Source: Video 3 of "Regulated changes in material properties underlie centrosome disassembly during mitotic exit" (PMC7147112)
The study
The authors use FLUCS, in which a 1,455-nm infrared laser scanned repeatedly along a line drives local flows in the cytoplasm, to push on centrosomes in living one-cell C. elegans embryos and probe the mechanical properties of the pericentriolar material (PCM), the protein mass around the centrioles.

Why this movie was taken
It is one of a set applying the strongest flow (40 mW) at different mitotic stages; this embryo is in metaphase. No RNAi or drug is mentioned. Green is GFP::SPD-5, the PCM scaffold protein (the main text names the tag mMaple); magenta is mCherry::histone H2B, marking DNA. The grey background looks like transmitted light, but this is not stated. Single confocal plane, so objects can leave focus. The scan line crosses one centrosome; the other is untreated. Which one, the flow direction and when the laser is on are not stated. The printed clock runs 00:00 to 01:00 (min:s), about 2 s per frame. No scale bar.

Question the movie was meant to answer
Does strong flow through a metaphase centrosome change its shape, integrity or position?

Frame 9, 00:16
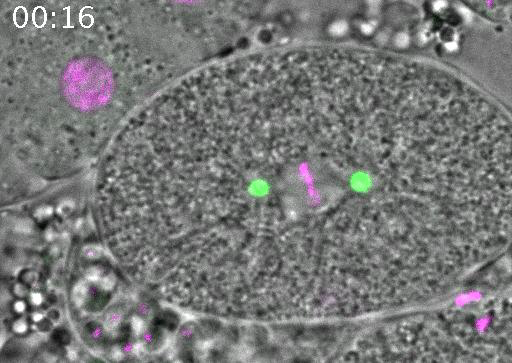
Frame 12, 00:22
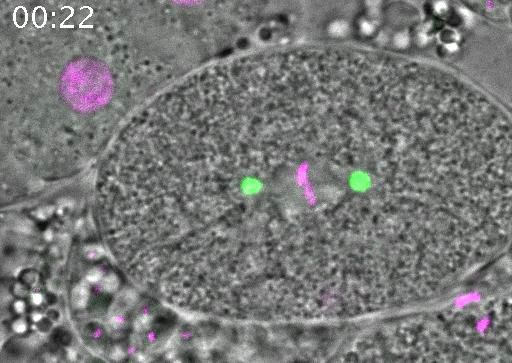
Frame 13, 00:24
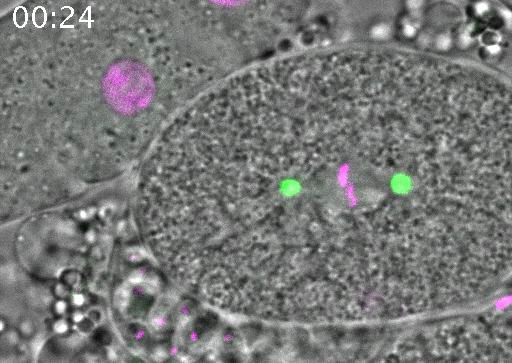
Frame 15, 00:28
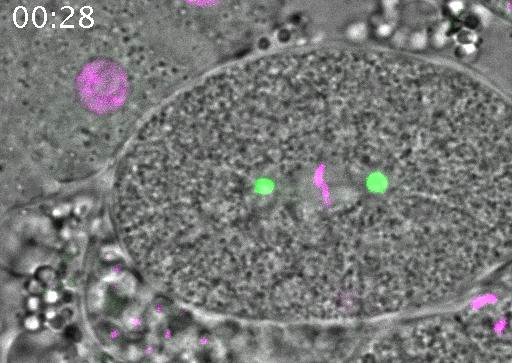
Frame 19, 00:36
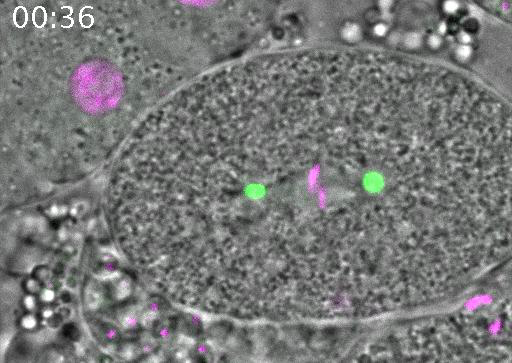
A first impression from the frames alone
The spindle lengthens by nearly half within about 45 s while the chromosomes stay in one plate, and it creeps rather than springs back. Seen: pole separation rises by about 45% with no sister sets moving apart, the outward motion nearly stops at 00:28, does not visibly reverse, then resumes and is faster after about 00:40. Established: strong spindle elongation in this embryo normally accompanies sister separation. Inference: the metaphase spindle behaves like a yielding network under load, and large elongation can be uncoupled from chromosome separation. Normal posterior displacement or early anaphase pulling may contribute, because embryo polarity is not marked.

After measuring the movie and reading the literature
Pushed spindle pole drifts away from chromosomes
In one worm embryo, after laser-driven flow was aimed at one pole of the dividing spindle, that pole slid away from the chromosomes and the spindle became 46% longer in about 45 seconds, of which only the first 19% clearly happened while the chromosomes were still in one plate; the authors already describe the pole as coming off the spindle.

The cause of this lengthening cannot be tested here: no unlasered metaphase movie, no metaphase heat-only record and no laser-off period is available. Of two movies that start in metaphase, one (this one) lengthens strongly; the other, Video 6, gains only 9% before sisters split, and its treated centrosome breaks.

In a worm zygote, motors at the cell cortex pull the spindle poles outward, while chromosomes and spindle microtubules hold them together. Here strong flow is sent through one pole.

The lengthening itself is real. Pole separation is flat for 14 s (98-100 px), then climbs to 144 px at 1:00, +46%. Fig. 1F, which appears to be the same embryo, puts laser onset at about clock 0:10, so the change starts 4-6 s later. It is not drift: a neighbouring nucleus used as reference gives the same answer. The treated pole moves about 34 px outward, the untreated pole about 11 px, and the plate about 3 px. The treated half spindle stretches 63%, the untreated half 29%.

Two parts of the first reading fail. A single tight plate is secure only to about 0:34, when the spindle is 19% longer. Later the plate forks into X and V shapes whose widest slices match a just-splitting plate in Video 6, though no clean pair of sister sets appears. If the right-hand piece is one sister set, the untreated half has kept its normal length, so late anaphase onset is not excluded. And 'creeps rather than springs back' was not tested, because the laser is marked on to the end. The slowing near 0:28 coincides with stage jumps that took the pole about 30 px from its usual position, probably off the beam (inference). There was no recoil, but over only two or three frames.

The best explanation, at about 50%, is that flow loosens the treated pole's link to the spindle and cortical pulling draws it out. The drawn flow is perpendicular to the motion. Against a purely cortical cause, the single gpr-1/2(RNAi) example, with pulling reduced, still lengthens about 25%, nearly symmetrically, while its chromosomes are aligning. Normal late-metaphase and early anaphase lengthening is the main rival (about 30%).

The authors already report the core: in metaphase, flow detaches the centrosome from the spindle and moves it toward the cortex, citing this video. In what I read they do not plot pole separation. Early pole separation when chromosome links are weak is also known from kinetochore-factor depletions. What remains is one quantified embryo, useful mainly as a reason to repeat it with the laser switched off mid-stretch.

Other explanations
1. Normal late-metaphase lengthening then anaphase onset, sisters splitting obliquely or out of plane: about 30% as main cause, about 60% as a contributor after 0:36. For: X and V shapes; if the lower-right piece (x about 345) is the right sister set, the right half spindle is about 52 px, close to its starting 49 px; the rate is near what I know for anaphase pole separation (established knowledge, not measured here); wild-type biphasic metaphase with rapid late lengthening is described in PMC11376571; the gpr-1/2(RNAi) example shows 25% lengthening as chromosomes align. Against: start 4-6 s after laser onset, strong left-right asymmetry, tight plate to 0:34 at +19%; the plate was already tilted about 19 degrees at frame 1, so an offset of its ends is not proof of splitting.
2. Flow itself drags the pole: about 12%. Against: the drawn flow axis is perpendicular to the motion. For: return flows and stage re-aiming could have an axial component; not measured.
3. Heat alone shifts microtubule dynamics: about 6%. No metaphase heat-only images found (Fig. S1E is anaphase-telophase; Fig. 1H plots only PCM length for it).
4. Stage drift, splicing or scaling artefact: under 2%; separation is differential and the neighbouring nucleus gives the same result.

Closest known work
Nearest: PMC7147112 (source, opened): same event in the same video, described as detachment toward the cortex; lacks a spindle-length curve, the untreated-side stretch and plate timing. That measurement in one embryo is all that is left as new.
PMC6303103 (opened at passages): in the same kind of embryo, cortical forces separate poles and are opposed by load-bearing attachments; HCP-1/2 or CLS-2 depletion gives early pole and chromosome separation without premature anaphase onset (separase sensor). Same: pole separation uncoupled from anaphase when links are weak. Differs: genetic, not local, chromosomes do not congress.
PMC11376571 (opened at passages): spindle-length archetypes, biphasic wild-type metaphase, 'spindle weakening' with faster elongation. Differs: no local mechanical perturbation.
PMC5437269 (opened at passages): half-spindle length maintained through mitosis, pole-chromosome link through a network. Differs: no metaphase pulling test in the passages read.
PMC12621997, PMC8956289, PMC13448692 (abstracts only): anaphase tension, cortical pulling in elongation, ablation.

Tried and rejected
Stage drift as cause: rejected by differential distance and the neighbouring nucleus. Duplicate or spliced frames: frame differences show no repeats, only stage-jump peaks. 'Faster after 0:40': not supported. Video 6 as a repeat: came out against, +9% only. Videos 4 and 5 as controls: sisters already parted. Slice-width test for sister splitting: detects the visible split in Video 6, ambiguous in the main movie after 0:36. Recoil test: impossible, laser not switched off. Purely cortical cause: weakened by +25% in the gpr-1/2(RNAi) example, though that embryo was still aligning chromosomes. Searches for metaphase spindle lengthening after local flow or heating found none beyond the source, within 7 word-matched searches of open papers.

